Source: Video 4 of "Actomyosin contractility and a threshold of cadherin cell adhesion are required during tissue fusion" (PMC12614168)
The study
The authors culture pieces of the midface of mouse embryos, film F-actin live in the region where the medial and lateral nasal processes (two facial swellings) meet, and use drugs and mouse mutants to test what actomyosin contractility and cell adhesion do in lip development.

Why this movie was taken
It is the solvent (DMSO) control for a drug experiment with the myosin II inhibitor blebbistatin. The explant is from a wild-type embryo at the 9 tail-somite stage (about E10.5), with DMSO added 1 h before imaging. The single channel (pale cyan-white) is SiR-Actin, a live dye for F-actin. Images are 3D renderings of confocal stacks, taken every 10 or 20 min; the printed clock (h:mm:ss) runs from 0:00:00 to 10:00:26. Dye signal rises with time and the authors adjusted display thresholds during movies, so overall brightness is not directly comparable between frames. The frames do not label which side is medial or lateral. Scale bar 50 µm.

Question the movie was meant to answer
Without inhibitor, what happens to F-actin and to the two nasal processes over about 10 h?

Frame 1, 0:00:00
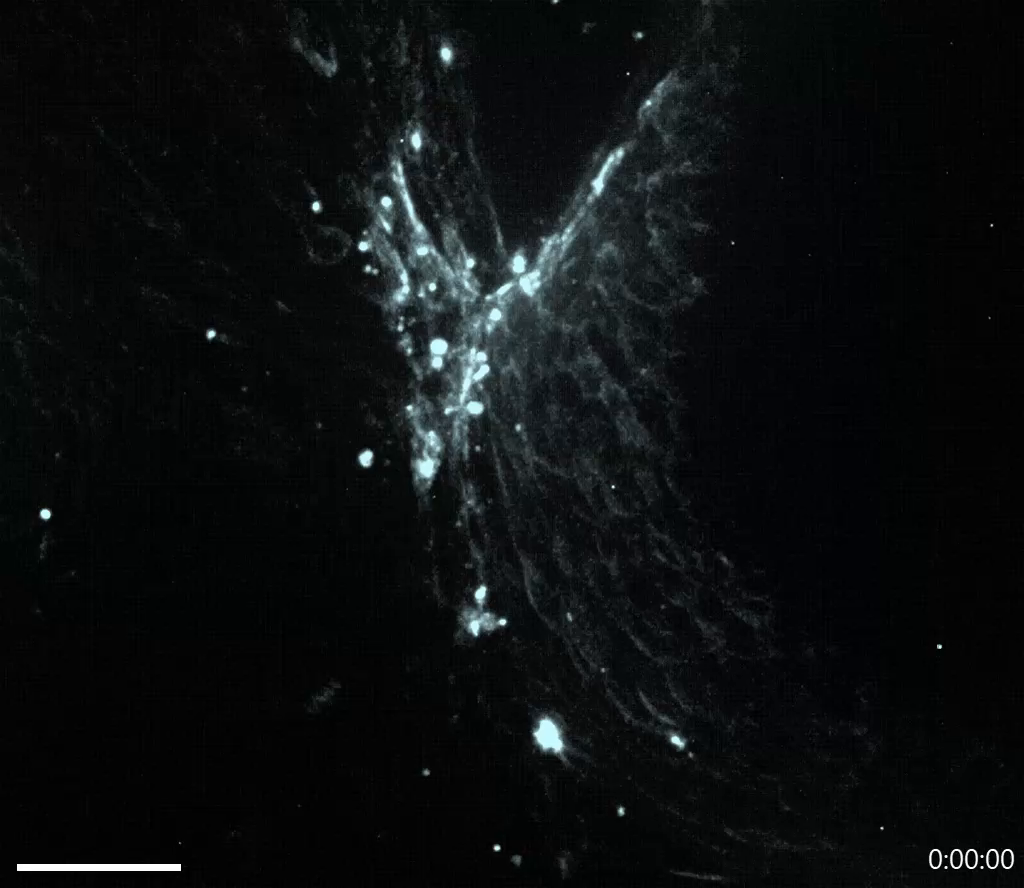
Two facial swellings, the medial and lateral nasal processes, meet here to build the upper lip. Each has a core of mostly neural crest-derived mesenchyme under an epithelial sheet. From other work, the epithelia adhere where they touch and form a seam, which the lip is thought to remove by cell death, migration and epithelial-to-mesenchymal transition [PMC11467802]; failure leaves a cleft lip. In the secondary palate, seam cells are also extruded, and this needs non-muscle myosin II [PMC4388528]. Myosin II can pull on F-actin anchored at cadherin junctions, so actin aligned across many cells could draw the processes together. With myosin left uninhibited, this DMSO explant sets the baseline for the blebbistatin test.

At the start, the processes already meet at the base of a V-shaped notch and diverge above it. F-actin is most concentrated beside the notch and where the processes converge. A nearly continuous multicellular bundle edges one process down to the vertex. Several separate strands approach from the other, set some 10–30 µm inside its thinly lit free edge. Enriched actin continues below the vertex, probably along the early seam. Away from it, fainter networks outline cells, many elongated along the process. This arrangement suggests tension, but a still frame cannot show it. Rounded, intensely labelled bodies cluster near the junction; they are probably dying or shed cells, although SiR-Actin alone cannot establish that.

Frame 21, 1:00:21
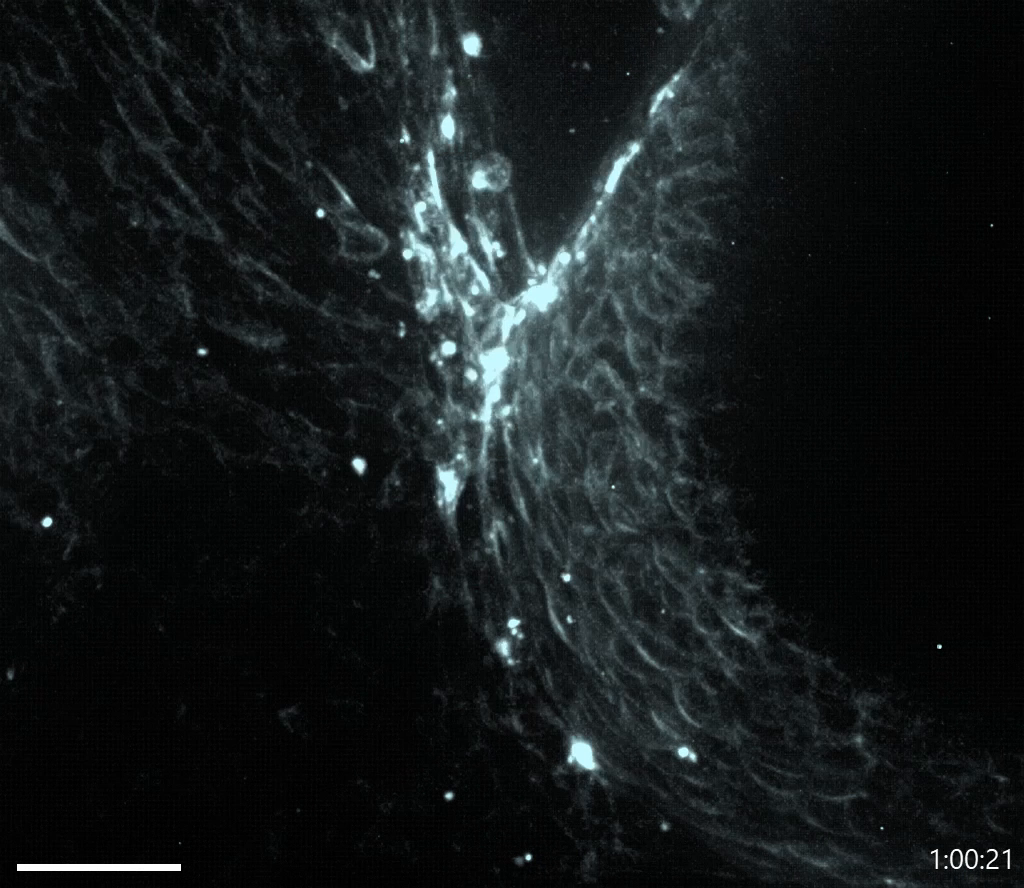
The two processes are drawing slightly closer, and actin at their meeting point is joining up. The actin strand on the multi-strand process shifts about 10 µm toward its partner, whose margin moves only about 3 µm the same way. The notch therefore narrows by several micrometres, too little yet to separate active pulling from drift or rotation of the explant.

By about 20–30 min, F-actin forms a nearly continuous Y: one arm along each side of the notch and a stem below the vertex. By 1 h the stem is thicker and clumped around dense foci. Contractile bundles may be condensing, but rounded bodies also gather there, and dye loading exaggerates the gain.

Dye loading probably also explains the cell outlines now visible in both processes. Many of these cells are elongated, and files of them converge on the seam, as expected if tension spreads into the tissue. Cells on the notch face of the multi-strand process are rounding up: a pale rounded cell or bleb sits beside an intense body from about 0:12 and has gone by 0:30, and a similar pair appears lower down by 1 h. Extrusion or death suits such a brief swelling better than division, but neither is proven.

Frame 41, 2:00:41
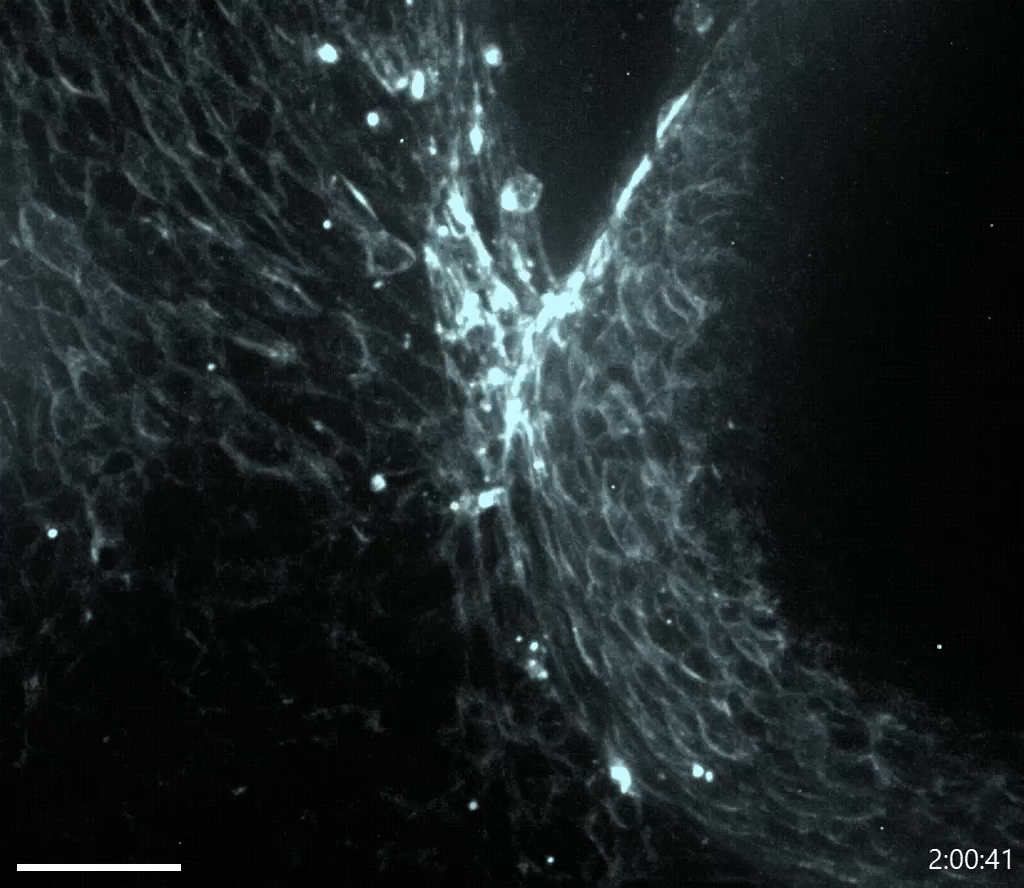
The processes are still drawing together while actin at their junction becomes a more continuous network. The multi-strand process shifts about 8–10 µm toward its partner and slightly down the seam. The opposing margin and even loose bodies also move, so much of this is whole-explant drift. Measured between the margins, the notch narrows by about 5 µm, so real approach continues slowly.

The opposite margin's beaded actin merges into a long, straight cable. At the vertex the strands of the multi-strand process now curve into a shared stem, which fans into filaments running between elongated cells. Straightness and convergence fit actomyosin tension carried cell to cell through adherens junctions, but dye loading contributes, and only the inhibitor or cutting the cable could show pulling.

Elongated cells still align with the seam, while cells farther away look more polygonal. The rounded cell on the notch face stays round for the hour without dividing, making extrusion or death likelier than mitosis. Below the stem, a tapered actin-rich body compacts and by 2:00 has a separate round piece beside it, as a dying cell might.

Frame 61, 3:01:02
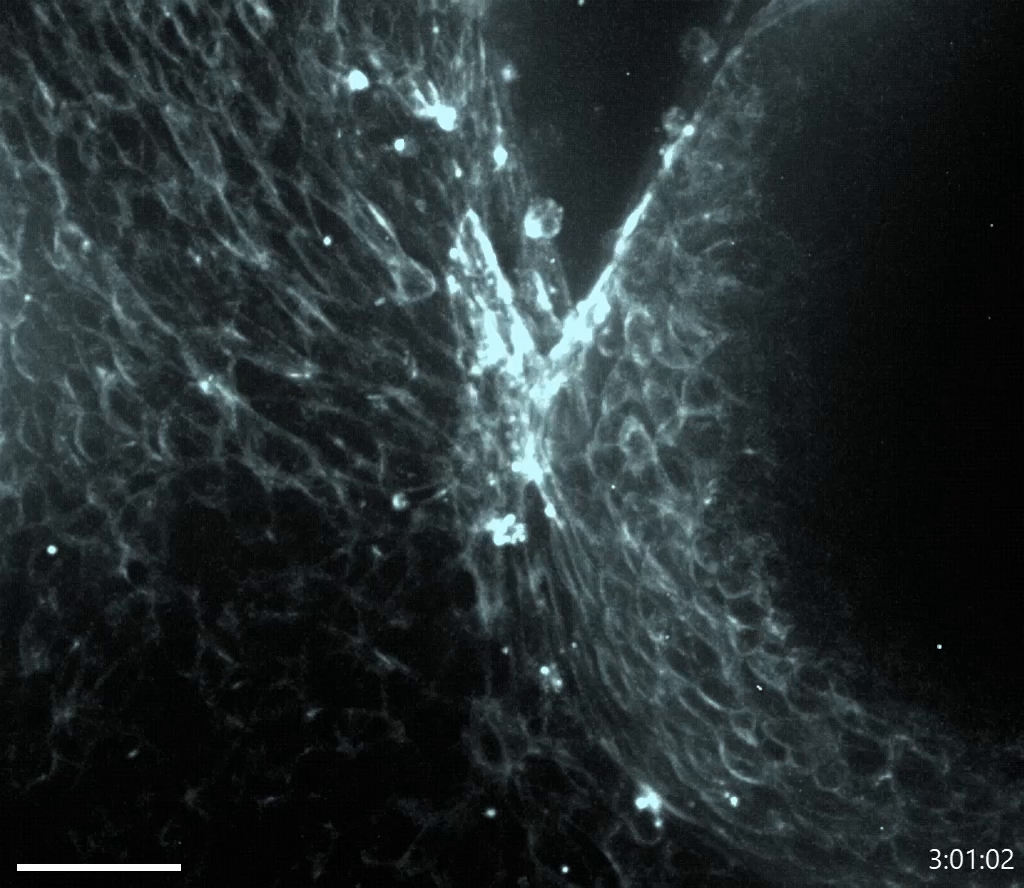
The actin on the multi-strand process is consolidating into a cable. By about 2:20, its loose inner strands have gathered into one thick, straight bundle, set back from the open notch by a dimmer strip of tissue and running down to meet the opposite cable. The point where the cables meet shifts roughly 20 µm down the seam, while nearby cells and the open notch base shift about 7–10 µm, so the arms lengthen and the dense stem shortens. Myosin-driven bundling could do this, though dye loading exaggerates the thickening. The processes keep approaching at the earlier pace: tissue and bodies beside the multi-strand margin travel about 7 µm toward the partner, while the opposing margin moves only 0–2 µm away, a net 5–7 µm. The notch base descends no more than the tissue around it, so there is no zipping upward.

Cells are probably dying at the seam. The actin-rich body below the stem, already in separate pieces, breaks into a cluster of small round fragments by about 2:20, much like apoptotic fragmentation, although only a caspase or membrane marker could confirm it. By about 2:50, rounded bodies bulge from the upper end of the opposite cable, possibly extruding cells. The rounded cell on the notch face still has not divided, which further weakens mitosis.

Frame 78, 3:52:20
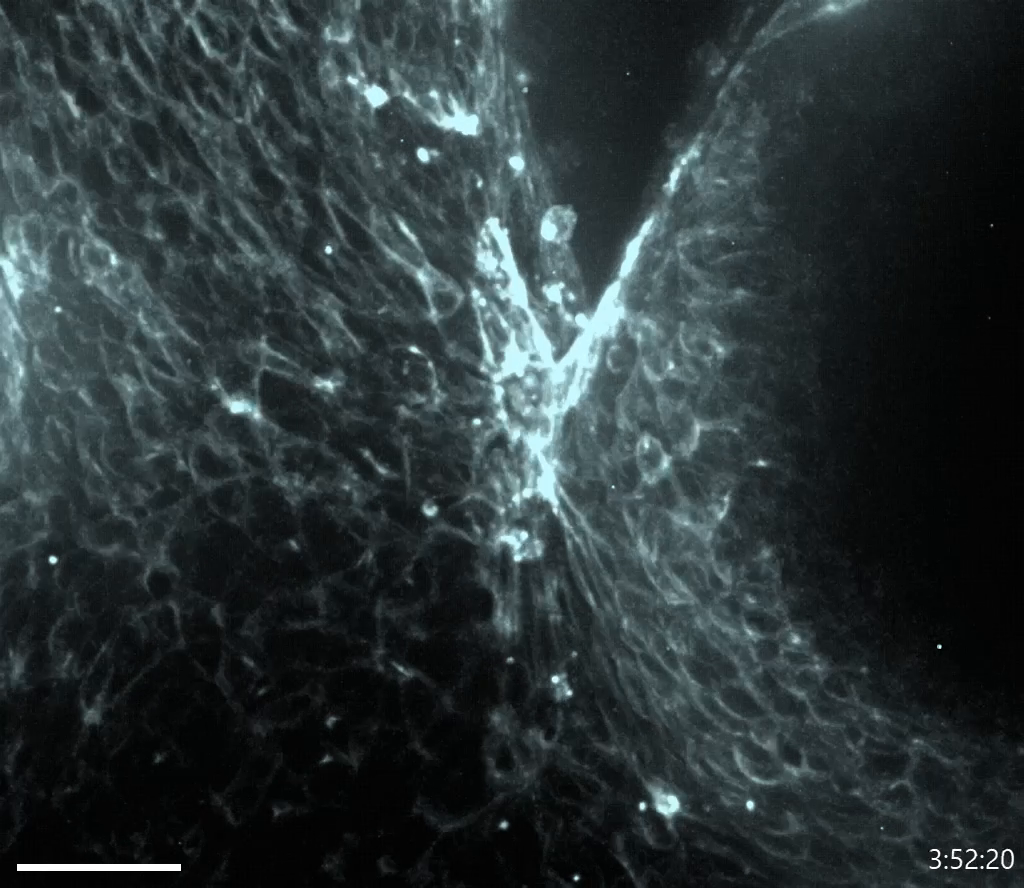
The multi-strand process is being drawn or pushed toward the seam more than its partner moves away. Cells on its flank travel about 6–8 µm toward the seam and its cable about 6 µm, while the opposing margin and nearby cells move only about 1–4 µm the same way. Tissue and landmarks on the two facing margins therefore converge by about 4–5 µm, close to the earlier pace. The notch still looks no narrower, because its sides also shift down the seam and its angle does not close. Tension passed from cell to cell could do this, but so could tissue growth or slow rotation of the explant.

The cables' meeting point no longer descends: it holds its level while neighbouring cells drift a few micrometres down the seam, weak support at most for zipping. Beneath it the dense stem opens into separate strands around rounded outlines, suggesting rearranging seam cells, while straighter filaments fan from its lower end into the opposing process.

The fragmented body loosens further, consistent with cell death. From about 3:25 a rounded cell with punctate actin appears in the multi-strand process; it could be preparing to divide or dying, and it has not divided yet.

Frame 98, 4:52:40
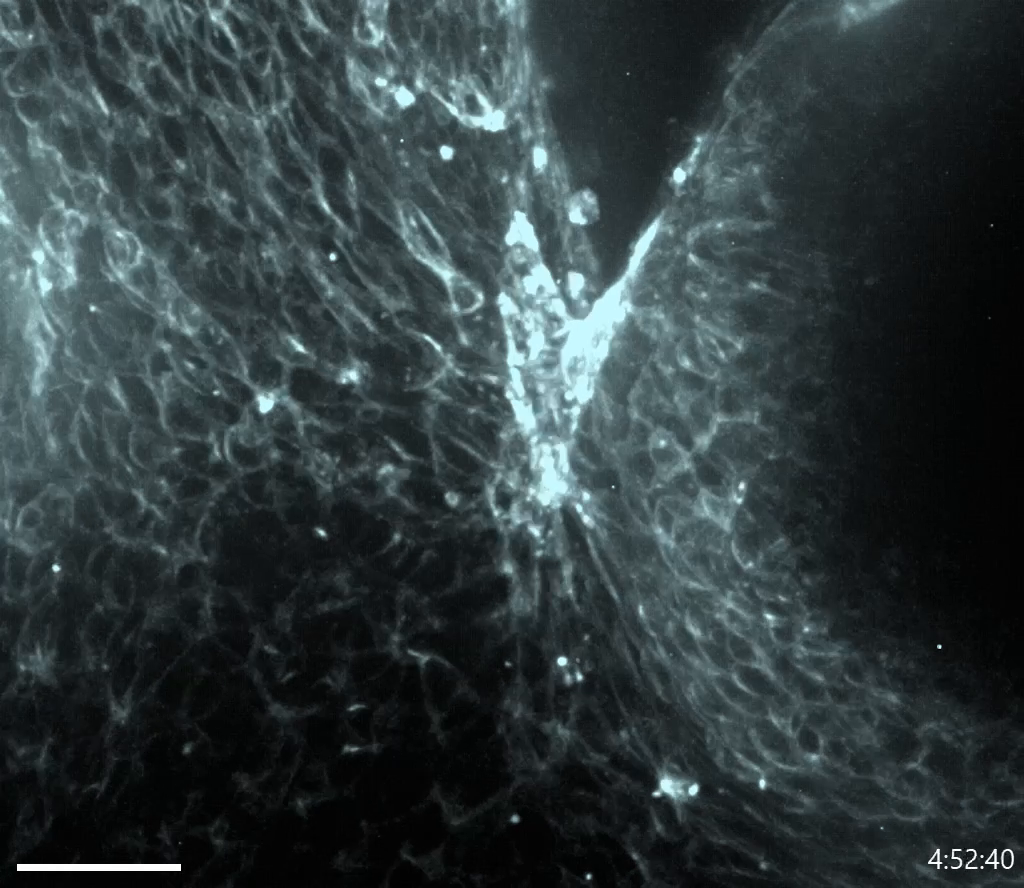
The processes approach again, unequally: cells and loose bodies on the multi-strand process travel about 8 µm toward the seam, while the opposing margin retreats only 2–3 µm, so the notch narrows by roughly 5 µm. Bodies below the junction also shift up to 5 µm toward it, reversing the earlier drift. Tissue is thus converging on the junction, as contractile cables could cause, although growth or tilting of the explant remains possible.

The multi-strand process's single straight cable is reorganizing into a beaded column facing a thick actin wedge on the opposite margin. They join at a compact cluster lower in the seam, with dimmer, rounded outlines between them. Seam cells may be contracting or rearranging here; saturation and dye loading limit any claim of actin gain. The notch base rises only a few micrometres, much like the tissue just beneath it, so zipping remains unproven.

The fragmented body disperses by about 4:22, perhaps through debris clearance. The punctate cell produces no visible daughters; by about 4:30 its curved border has straightened into a bright bar ending in a star-shaped node, from which fine strands run toward the seam. That favours a cell changing shape or its neighbours' borders coming under tension over division.

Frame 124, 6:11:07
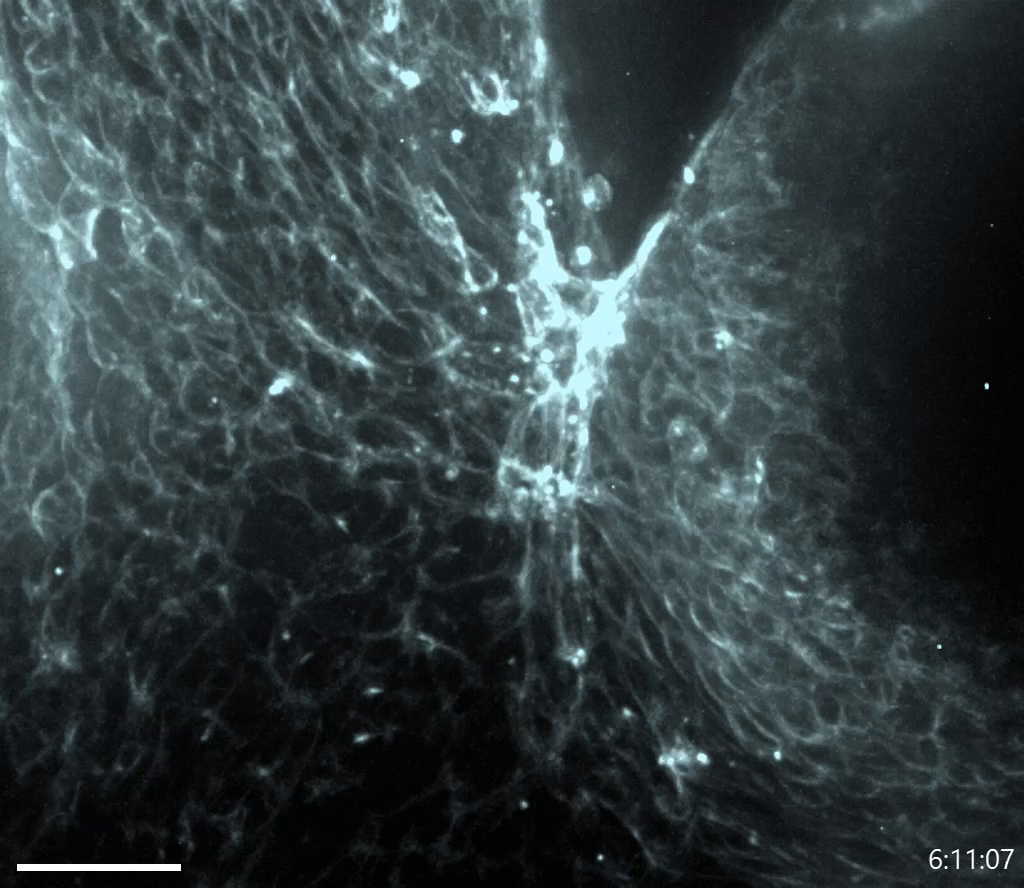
The two processes are now joined by bright actin at the notch base, which hints at zipping without showing it. The beaded column and opposite wedge merge beneath the vertex by about 5:32, and by 6:11 actin bridges the notch base. The vertex where the bright arms meet rises about 11 µm, but dimmer tissue already filled part of that stretch: the tip of the open notch rises only about 5–6 µm, against 3–5 µm for tissue beside both margins. At most a couple of micrometres could be new contact. The notch narrows only about 2–3 µm. Bodies below the seam also rise, so tissue again converges on the junction, although tilting or growth could contribute.

Under the actin hub, the dense column opens into parallel strands ending in a broader cluster. Seam cells may be stretching or rearranging along the contact line; a display change probably makes the final opening look more abrupt.

In the multi-strand process, fine strands between the star-shaped node and the seam are clearest around 5:30–5:45, then fade. They could be cell protrusions or tensed cortex. In the opposing process a short cell border brightens by about 5:23, becomes an intense body by 5:32 and has small pieces beside it by about 5:41, probably a dying cell.

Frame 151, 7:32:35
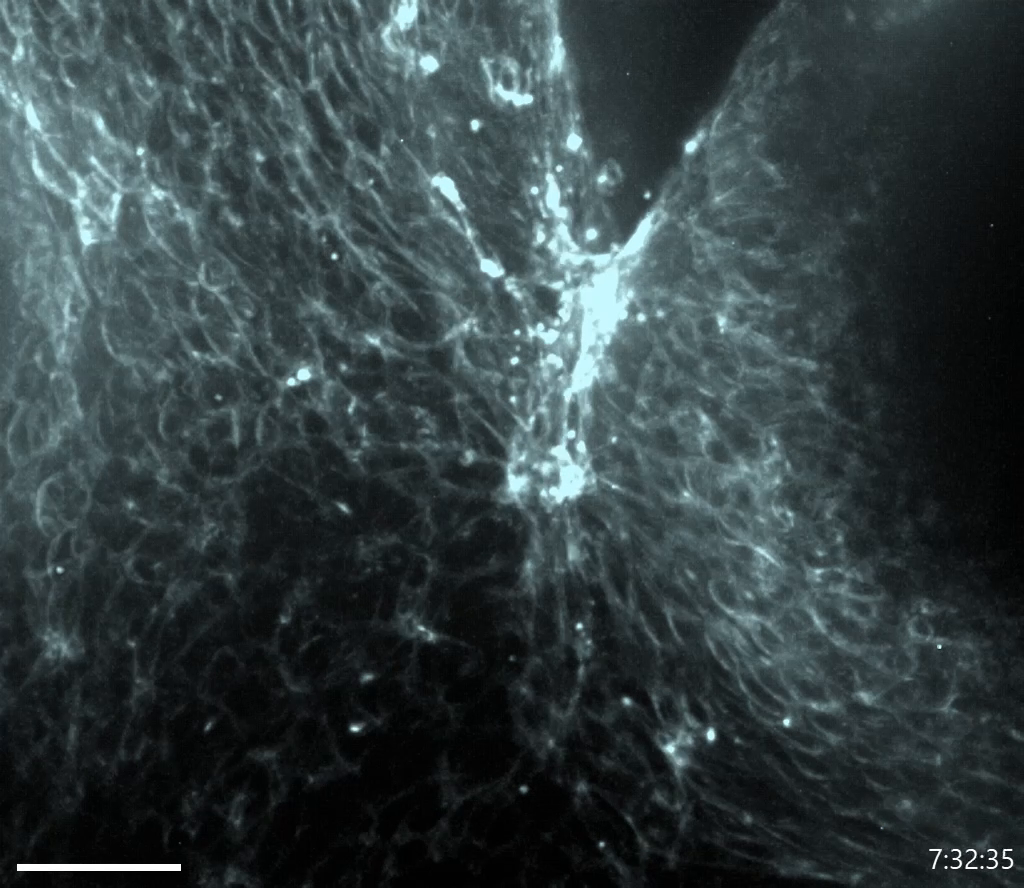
The two processes keep closing while actin at the seam becomes strongly lopsided. Cells and attached bodies on the multi-strand process travel about 5–6 µm toward the seam, while the opposing margin hardly moves, so the notch narrows by roughly 5–6 µm. Bodies below the seam also rise 7–10 µm toward its lower actin cluster, which moves only a few micrometres. This convergence fits contractile pulling, though growth or tilting could still contribute.

The opposing wedge extends down the seam as one thick cable, while the multi-strand process's beaded column breaks into scattered round foci. Seam cells there are probably dying, shedding or remodelling. The actin bridge persists and straightens across the notch base by about 6:50, supporting stable contact. The base rises about 7 µm, slightly more than tissue beside the margins (3–5 µm) but no more than a nearby loose body, so further zipping is possible but not shown.

In the multi-strand process, an elongated actin outline collapses by about 7:05 into two dense bodies linked by a beaded strand. Cell shrinkage or death is likelier than division, but neither is proven. The rounded cell on the notch face shrinks and fades without ever dividing, as expected of a shed or dying cell.

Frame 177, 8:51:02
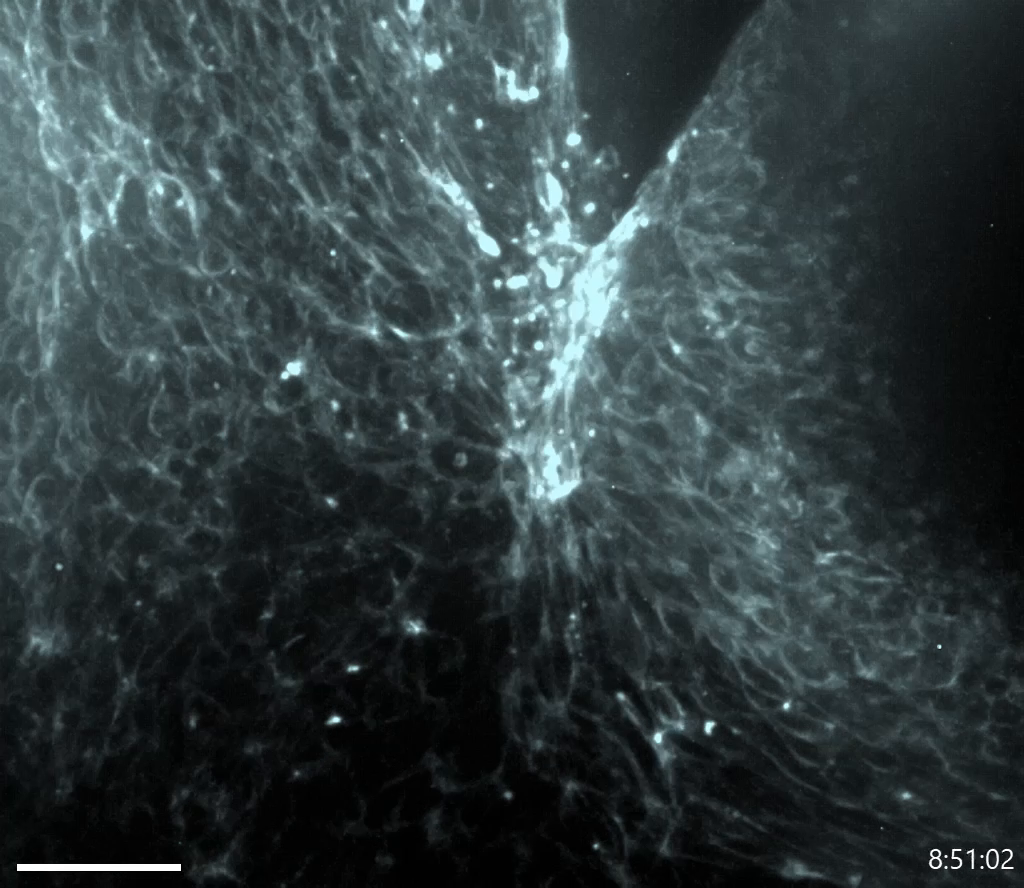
The processes keep closing, but the asymmetry has reversed: now the opposing margin advances steadily, by about 5–6 µm, while the multi-strand margin barely moves. The notch narrows by roughly 5–6 µm. Deeper cells of the multi-strand process shift 2–6 µm away from the seam, so tilting or growth must contribute; tension pulling the margins together remains possible.

The actin bridge first thickens, peaking near 8:00, then thins and breaks into a short, beaded link as the rounded notch base sharpens into a V. A contracting bridge could draw the margins together this way. The base rises only about 2–3 µm, less than a nearby loose body, so zipping is still unproven.

In the seam, the opposing wedge opens into parallel strands leaning toward the partner, and the lower cluster compacts from about 8:11. Beside the wedge, bright strands and foci ring a dark gap about 8 µm across; it is still open at 8:11, small by 8:21 and gone by 8:33 as the foci crowd together. Neighbouring cells may be closing around a lost or extruding cell, although drifting debris or cells moving in depth could fill the gap too. The linked dense bodies draw about 6 µm closer and fill with beads, favouring shrinkage or death over division.

